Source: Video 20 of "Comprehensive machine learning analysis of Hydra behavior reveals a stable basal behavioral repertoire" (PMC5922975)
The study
The authors film behaving Hydra, a small freshwater cnidarian with a very deformable body column and tentacles, extract motion and shape features from 5 s windows, and sort the windows into behavior types with trained classifiers or with an unsupervised two-dimensional map (t-SNE).

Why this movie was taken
A Hydra polyp was imaged for 3 days and nights (12 h light/12 h dark) between two coverslips 100 µm apart, which keeps it in view and its motion nearly two-dimensional. The map was divided into motif regions, and this movie collects example clips from one region. Layout: a grid of 42 clips (7 columns by 6 rows) playing together; they come from different moments of the recording, so neighboring panels are not a time sequence. Greyscale, animal bright on dark; no marker is described. Frame interval is not stated for this movie (other recordings: 5 Hz; about 25 distinct frames would fit one 5 s window). No clock or scale bar.

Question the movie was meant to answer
What, if anything, do the animal's body and tentacles do in these clips, and how alike are the clips?

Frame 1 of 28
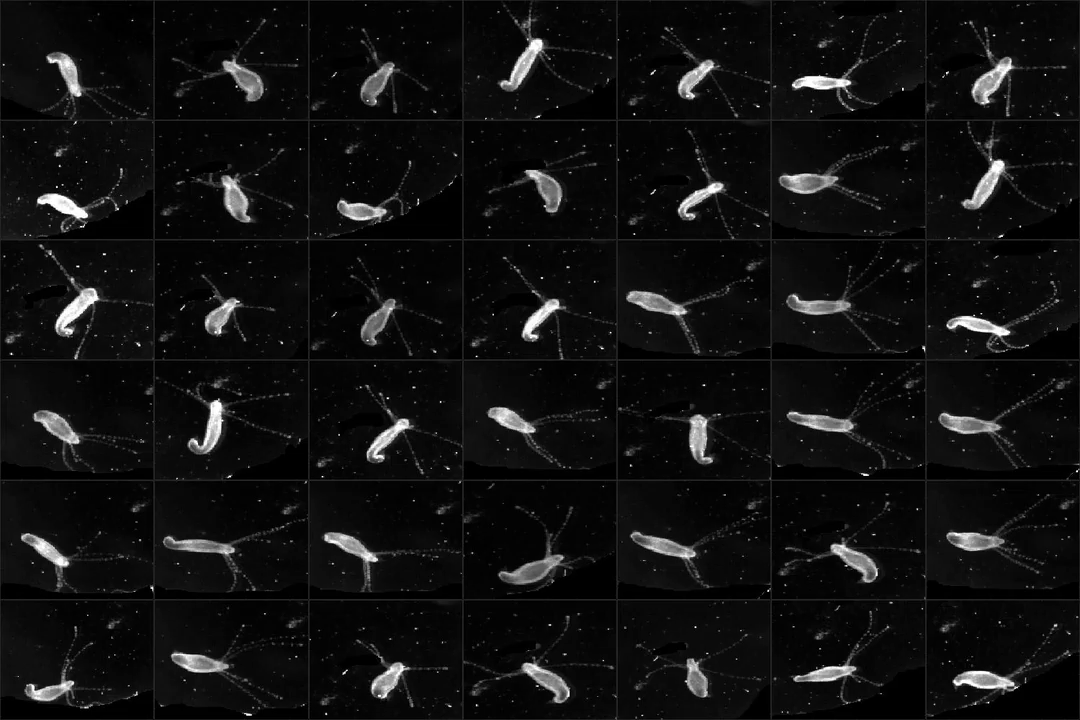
The animal is a single Hydra polyp, a two-layered epithelial tube with a foot at one end and a mouth ringed by tentacles at the other. In Hydra generally, the epithelial cells are also the muscle: ectodermal fibers run lengthwise and shorten the body, while endodermal fibers run around it and narrow and lengthen it against the fluid-filled gut. Diffuse nerve nets coordinate them, so contraction, elongation, bending and tentacle movement can be read from outline alone. The clips test whether one region of the behavior map holds one consistent action, or inaction, drawn from different moments over three days.

At the outset the polyp is neither balled up nor stretched to a thread in any clip. The column is moderately extended, from short and plump to slender, and in many clips the foot end curls into a hook, implying uneven tension along its sides. Most visible tentacles are long and thin, so their longitudinal muscle is probably largely relaxed; their beaded texture probably marks batteries of stinging cells. Brighter margins along many columns fit a body wall seen edge-on around the gut cavity. Body orientation varies widely, so the clips share a posture rather than a heading; a single frame cannot show whether the animal is resting or moving.

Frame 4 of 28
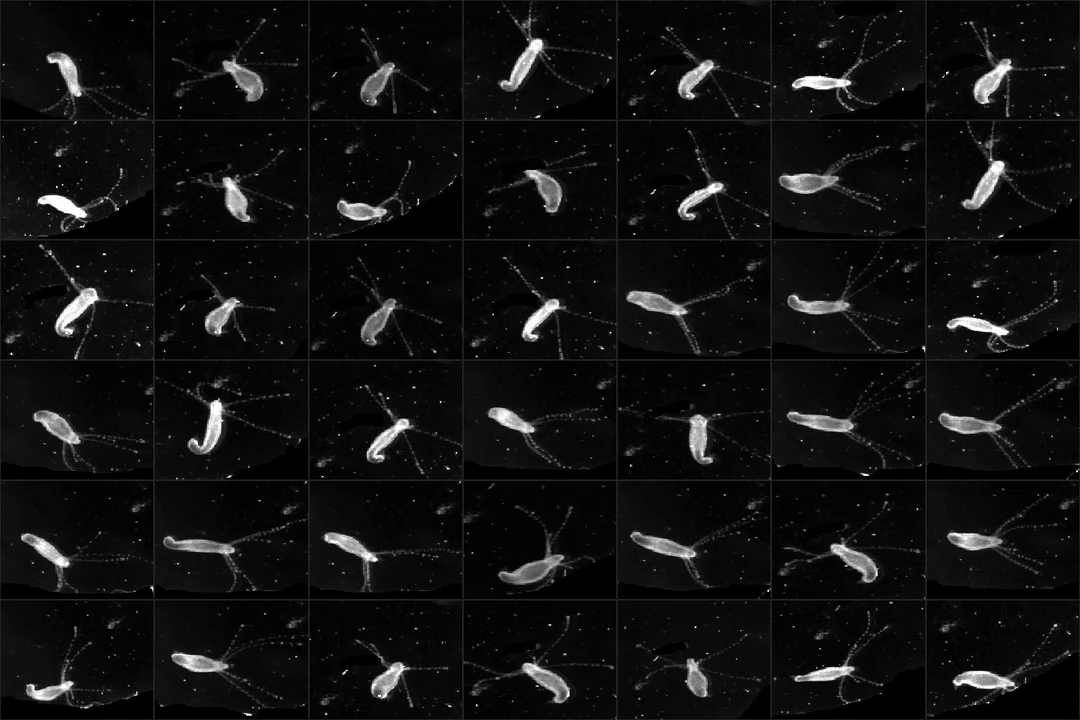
The polyp narrows its body column in about a dozen clips, without lengthening. In the last clip of the top row, the first two of the second row and several in the bottom rows, the column outline loses about 5 to 15% of its area, mostly from the mid-body flanks, while foot, head and long tentacles stay almost in place. In the remaining clips the column holds its shape.

Narrowing at constant length points to the ring-wise endodermal muscle, or to recoil of a stretched wall, rather than to the lengthwise ectodermal muscle. It also implies loss of volume: a closed, fluid-filled tube squeezed around its girth should lengthen, as in ordinary elongation. The gut cavity is therefore probably emptying, most likely through the mouth. In Hydra generally, water that enters by osmosis collects in the gut and is periodically voided this way, and possibly through a pore in the foot (PMC10942621). No opening mouth or ejected material is visible, and some bulging toward the coverslips cannot be excluded.

If the clips run at about 5 Hz, this takes only about 0.6 s, so it is a fast squeeze rather than slow drift.

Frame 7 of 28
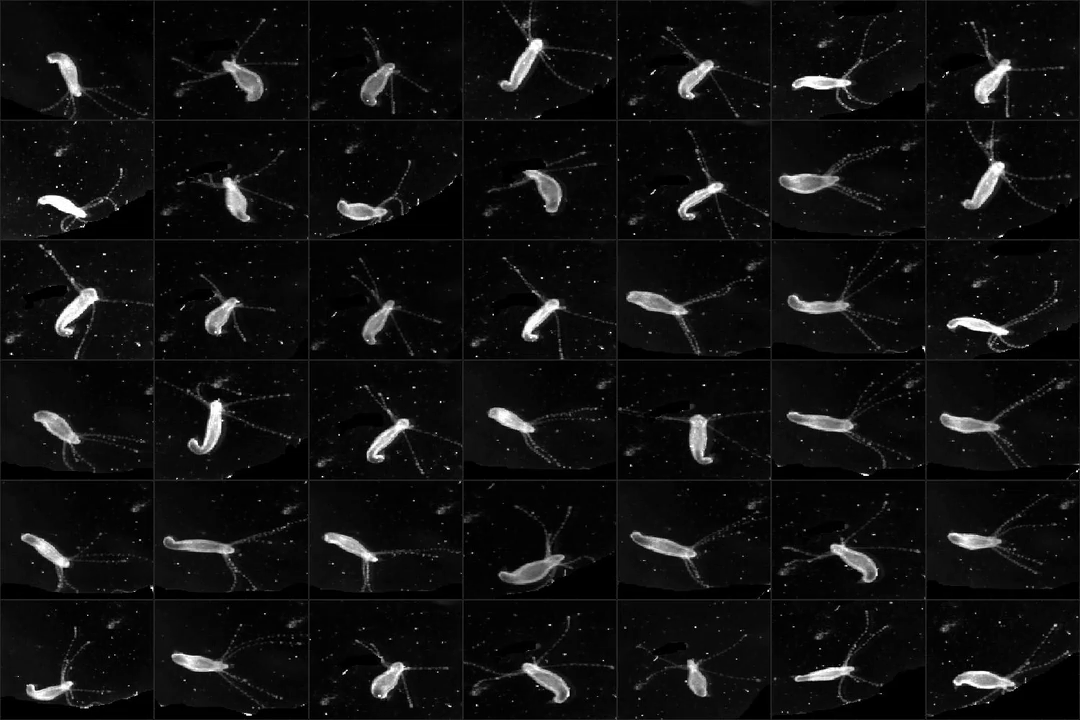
The squeeze continues in most of the clips that had begun it and starts in a few more. The third polyp of the third row loses about 13% of its column outline, and the last polyp of the fourth row, unchanged until frame 5, loses about 10% in two frames (roughly 0.4 s if 5 Hz). Column length hardly changes in either, so these polyps are still losing girth rather than elongating. In several early starters, including the first two of the second row, narrowing is already slowing.

The tentacles add useful evidence. They stay long and thin and shift only slightly, so the lengthwise muscle of column and tentacles is probably not being recruited strongly. An emptying driven by girth alone would leave them undisturbed in this way.

Calcium imaging of other Hydra links separate nerve networks to separate actions: an ectodermal network to contraction bursts, another ectodermal network to elongation, and an endodermal one, RP2, to egestion, the expulsion of gut contents (PMC7452734). The endodermal network is the natural candidate here, but outline alone cannot show it firing.

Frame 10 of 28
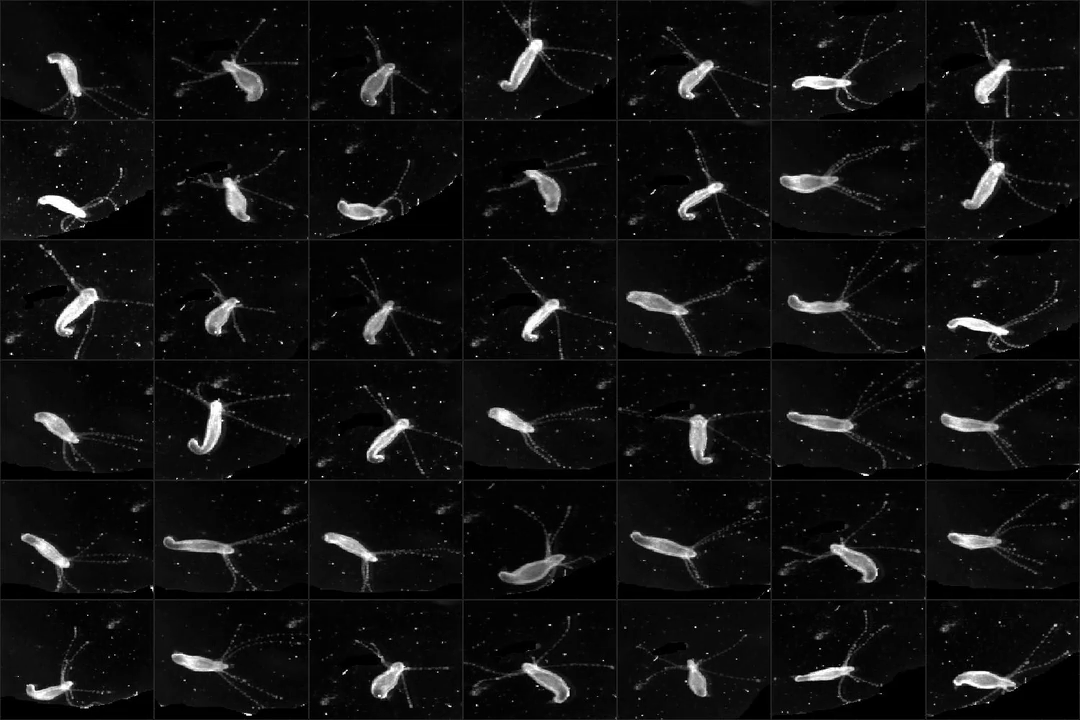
The polyp now begins the same squeeze in three more clips, the third, fourth and sixth of the second row, while the last of the fourth row and the third of the third row come close to their final girth. Their column outlines are then about a fifth smaller than at the start. About 18 of the 42 columns have narrowed or begun to narrow; the others hold their shape with tentacles extended.

The agreement between clips is becoming informative. The onset falls at different points in each window, yet the action is alike: the middle of the column narrows most, head and foot ends change less, and the length is kept. Most of it takes about four to seven frames (roughly 1 s if 5 Hz). This repeatable form suggests a distinct motor act, probably expulsion of gut fluid, rather than drift in a resting animal.

The earliest columns to narrow stay narrow, with no sign of refilling. That fits lost fluid, since a squeeze of a sealed cavity could spring back at once, although sustained circular tone could also hold the shape. Because the clips were grouped by similarity, they cannot show how often the animal does this.

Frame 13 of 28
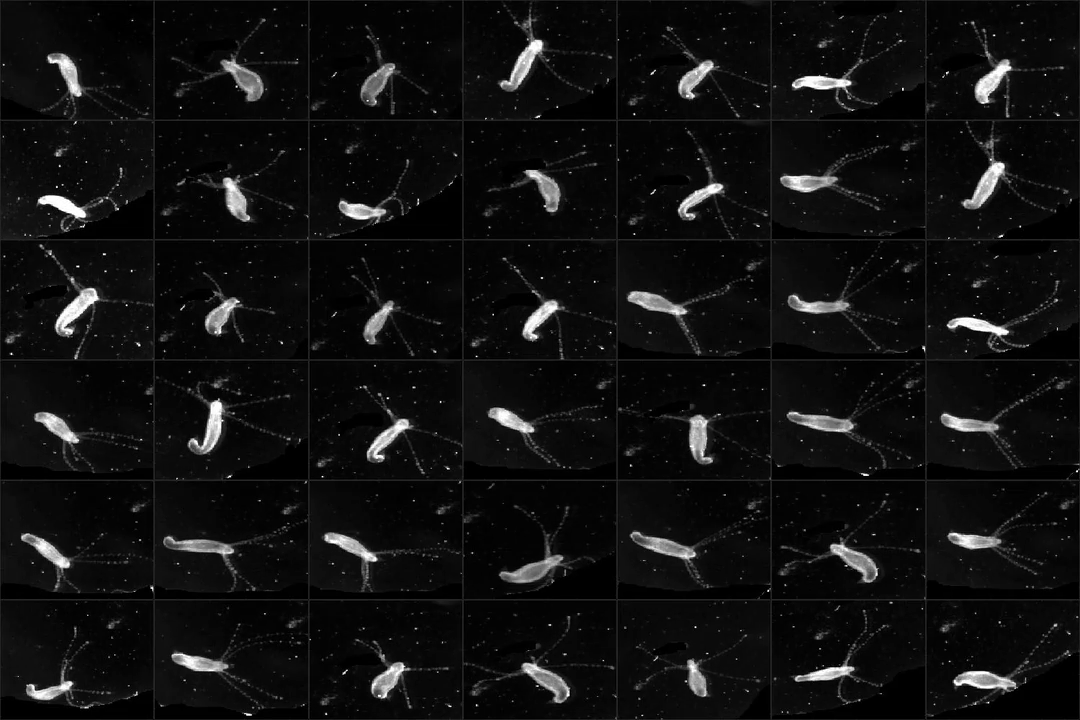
The polyp keeps squeezing in the three second-row clips that had just begun, and the fifth clip of the third row and the fourth of the fifth row join in. In the latter, an initially plump column loses about 9% of its outline in little more than a frame (about 0.2 to 0.4 s if 5 Hz), without shortening or lengthening. Columns that narrowed earlier remain narrow.

A different action starts in the fourth clip of the third row. Its column shortens by about 7% and becomes slightly wider while its outline area is kept, as expected when ectodermal lengthwise muscle begins to shorten a closed, fluid-filled body. The contrast is useful: the same posture can precede loss of girth with loss of apparent volume, or loss of length with volume kept.

The agreement between clips still needs tempering. Several show the polyp in nearly the same pose and surroundings, so some probably come from the same stretch of the recording. The long, spread tentacles remain extended throughout, so neither act is a general withdrawal of the animal at this stage.

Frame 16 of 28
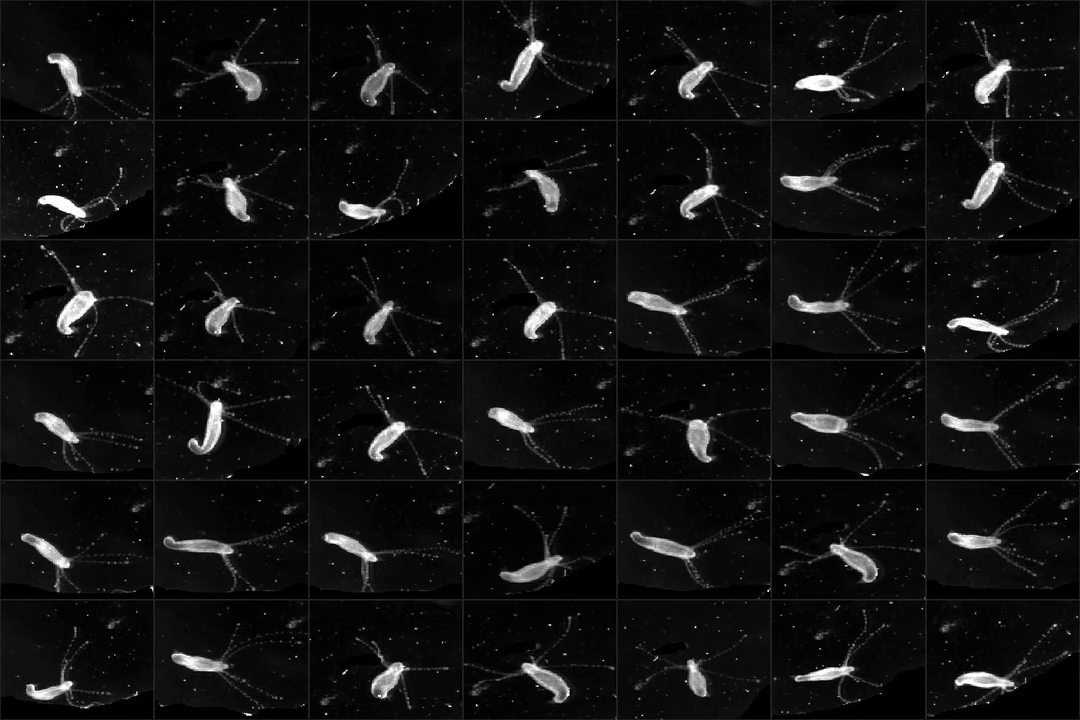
The polyp now contracts lengthwise in seven clips. The column is about 10 to 18% shorter than at rest, most clearly in the very bright polyp near the end of the top row and the slender one in the fourth row. It widens as it shortens, so outline area stays within a few percent, as expected when ectodermal longitudinal muscle squeezes a body holding a nearly constant volume of gut fluid. The mouth is therefore probably closed in these clips.

Meanwhile, other polyps squeeze without shortening much: the second of the top row and the last of the bottom row lose about a tenth or more of their outline, bringing the narrowed columns to about 22. The two acts are nearly opposite in shape, one losing length, the other girth.

Lengthwise contraction starts abruptly. In the bright and slender polyps about 10% of length goes in one frame (roughly 0.2 s if 5 Hz), followed by further shortening. The bright polyp's lower tentacles shorten and bunch in that same frame while the upper ones stay long, which favors local tentacle contraction over dragging by the head. In other Hydra, fast shortening accompanies bursts in the contraction-burst nerve network, a probable driver here.

Contractions starting together in separate clips reflect how windows were cut and grouped, not communication between clips.

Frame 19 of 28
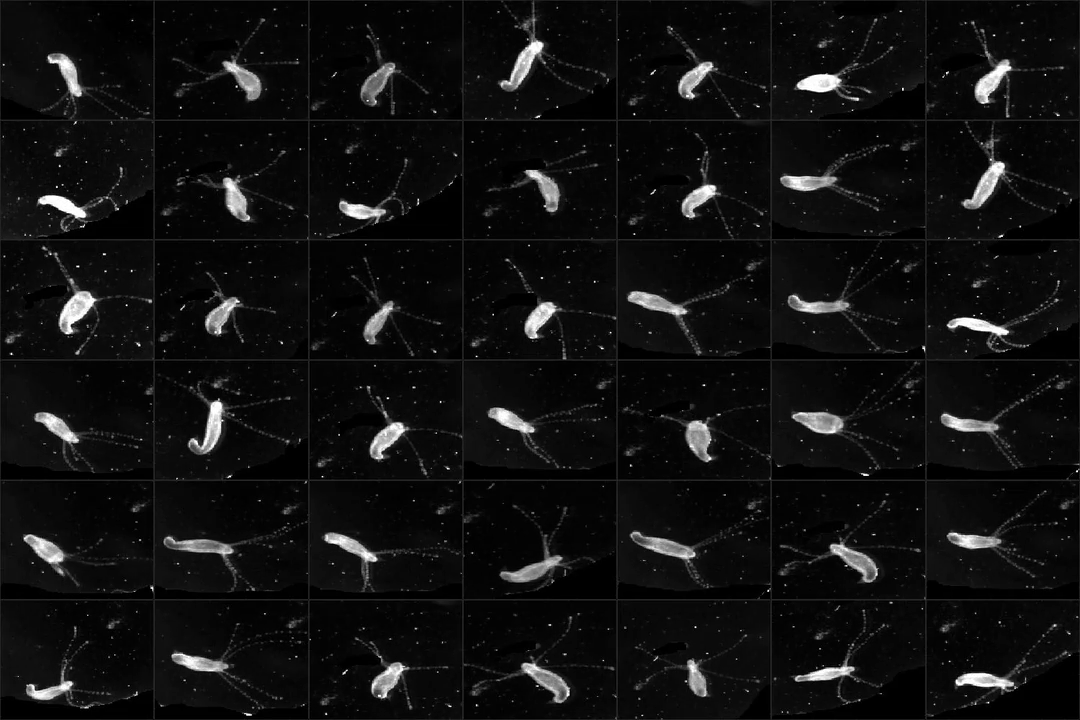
Lengthwise contraction now starts in the first polyp of the fifth row, which was still slender in the previous note. Its foot end stays in place while its head is drawn back toward it, and the column loses about a fifth of its length and swells at mid-body within about three frames (roughly 0.6 s if 5 Hz). The stationary foot suggests that the basal disc is anchored, so ectodermal muscle shortening pulls the head back.

This polyp's lower tentacles begin to shorten and swing as the column starts to move, and they move by more than the head does; those on the other side mostly keep their extension. The lower tentacles are therefore probably contracting themselves.

The seven columns already contracting keep shortening, to about 73 to 85% of their resting length, without re-extending. In other Hydra, repeated contraction-burst pulses sustain such shortening; continued shortening argues against slow relaxation alone.

The narrowed polyps behave differently. The second of the top row and the last of the bottom row are finishing their squeeze, and about 20 others hold their reduced girth with tentacles extended. No column is visibly refilling.

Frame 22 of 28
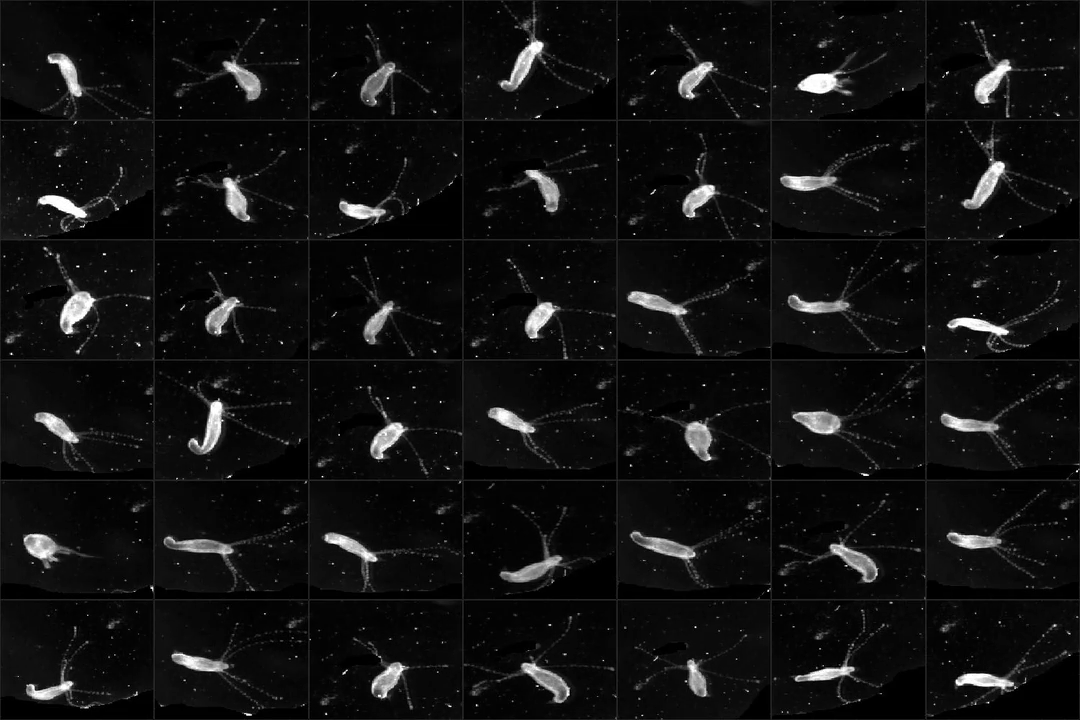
The contraction in the fifth row's first polyp now becomes nearly whole-body: the column draws toward the foot into a plump, almost round form, at about 60% of its resting length, and the tentacles retract in sequence. The lower ones, already short, become stubs. Those on the other side then shorten within about a frame, while one tentacle stays long and straight before beginning to pull in too.

In the top row, the bright polyp's remaining long tentacles also become shorter and thicker after its column contracted, favoring active shortening of their longitudinal muscle over dragging by the head. The staggered retraction suggests that column and tentacle muscles are coupled but not locked together, perhaps with activity reaching each tentacle at a different time.

The fourth row's plump polyp rounds further while its tentacles are still extended, so the column can contract strongly before they retract. The polyps that had narrowed earlier stay narrow and extended, which sets their lasting loss of girth apart from this withdrawal of the whole animal.

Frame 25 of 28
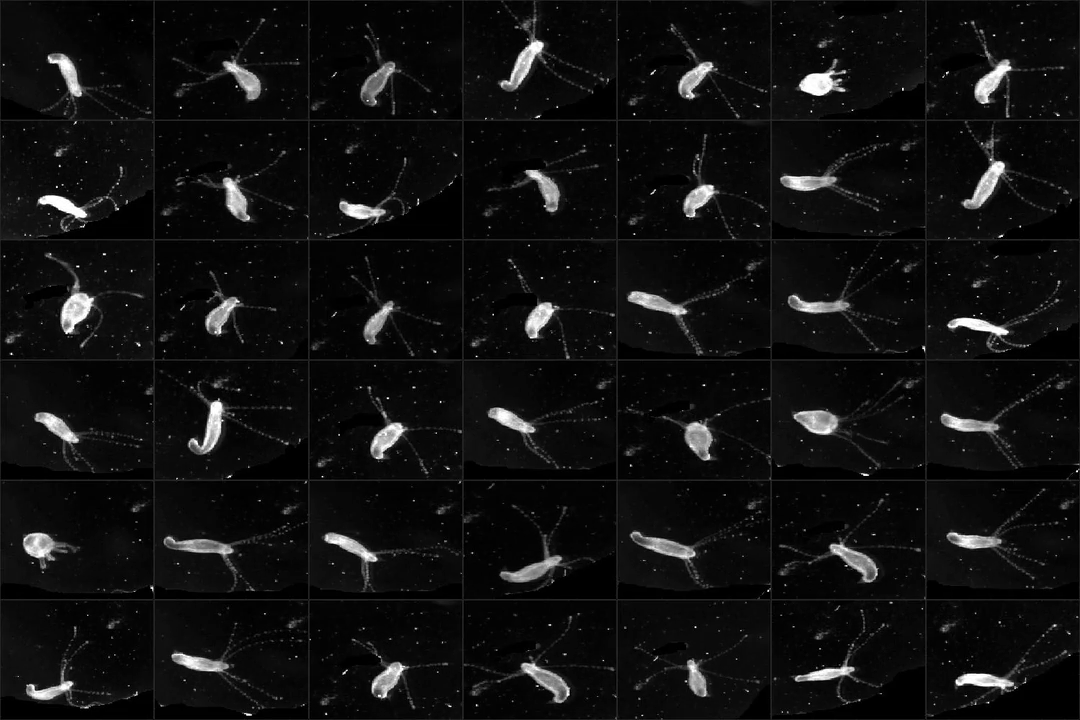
The contraction now spreads further into the tentacles of polyps whose columns had already shortened. The top row's bright polyp retracts its tentacles to stubs around a rounded body. The fifth row's first polyp draws in its last long tentacle within about a frame, becoming a near-ball with short tentacles.

The fourth row's plump polyp begins shortening its tentacles late in the interval, so its earlier extension was probably a delay. In the third row's first clip, the rounded polyp's tentacles likewise shorten, curve and look smoother within a single frame, probably as stinging-cell batteries crowd together. The sequence is not strictly column first, since the lower tentacles of the top-row and fifth-row polyps had started with the column; it is the remaining tentacles that lag. Delayed spread of excitation, or later recruitment by successive nerve bursts, could explain the lag; outline cannot distinguish them.

The polyps that squeezed earlier keep their reduced girth, about 10 to 27% smaller in outline than at the start, with length and tentacles largely unchanged. Refilling by osmosis would probably be too slow to show in these few seconds. This region therefore holds two motor acts: loss of girth in about half the clips and lengthwise contraction in eight.

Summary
A Hydra polyp is a fluid-filled epithelial tube whose cells are also its muscle. Ectodermal fibers shorten column and tentacles; endodermal fibers ring the gut and narrow the column. Nerve nets, not visible here, coordinate both.

In about 22 of 42 clips the column narrowed, most at mid-body, while its length and the long tentacles stayed nearly unchanged. About a dozen had begun by frame 4 (about 0.6 s if 5 Hz), 18 by frame 10 and 22 by frame 16 (about 3 s). Each squeeze took mostly about 1 s, reduced the column outline by 10 to 27%, and was held to the end. Loss of girth without gain in length implies that gut fluid was lost, probably through the mouth, although neither an open mouth nor ejected material is visible.

In eight other clips longitudinal muscle shortened the column to about 56 to 78% of its resting length, beginning between frames 13 and 17. These columns widened and kept their outline area, as expected for a closed tube of constant volume. Two became near-balls with stub tentacles. About 12 clips changed little.

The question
The clips do something: in about half, the body column makes a rapid ring-wise squeeze while the tentacles stay extended and still (compare frames 1, 13 and 25). This matches egestion, the emptying of the gut cavity, which other work links to an endodermal nerve network (PMC7452734). It differs from elongation, which would lengthen the body, and from a contraction burst, which shortens it. The clips share a starting posture and this one common act, but are not uniform: eight show lengthwise contraction and about 12 near-stillness, so the region is mixed. Onset times within the windows, headings and plumpness also differ. Several near-identical poses probably come from the same stretch of recording, so 42 clips are fewer than 42 independent examples, and the frequency of the act cannot be judged.

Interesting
1. The same resting posture leads to two opposite shape changes, loss of girth with loss of apparent volume, or loss of length with volume kept. Whether the mouth is open could be the switch. Confidence is high for the shapes, moderate for fluid loss, low for the switch. Dye in the gut, with the mouth in close view, would test it.

2. The squeeze is fast but not followed by refilling. Active endodermal contraction could drive it, or a wall stretched by osmotic filling could recoil once the mouth opens. Outline cannot separate these. Calcium imaging of endodermal muscle and nerve, with gut pressure varied by changing the osmolarity of the medium, could.

3. In the top-row and fifth-row polyps that contract fully, lower tentacles shorten as the column starts, and the others follow several frames later, one by one. Excitation may spread with delay, or later nerve bursts may recruit them. The order is fairly certain, the cause is not. Faster filming with calcium imaging of nerve and muscle would separate these.

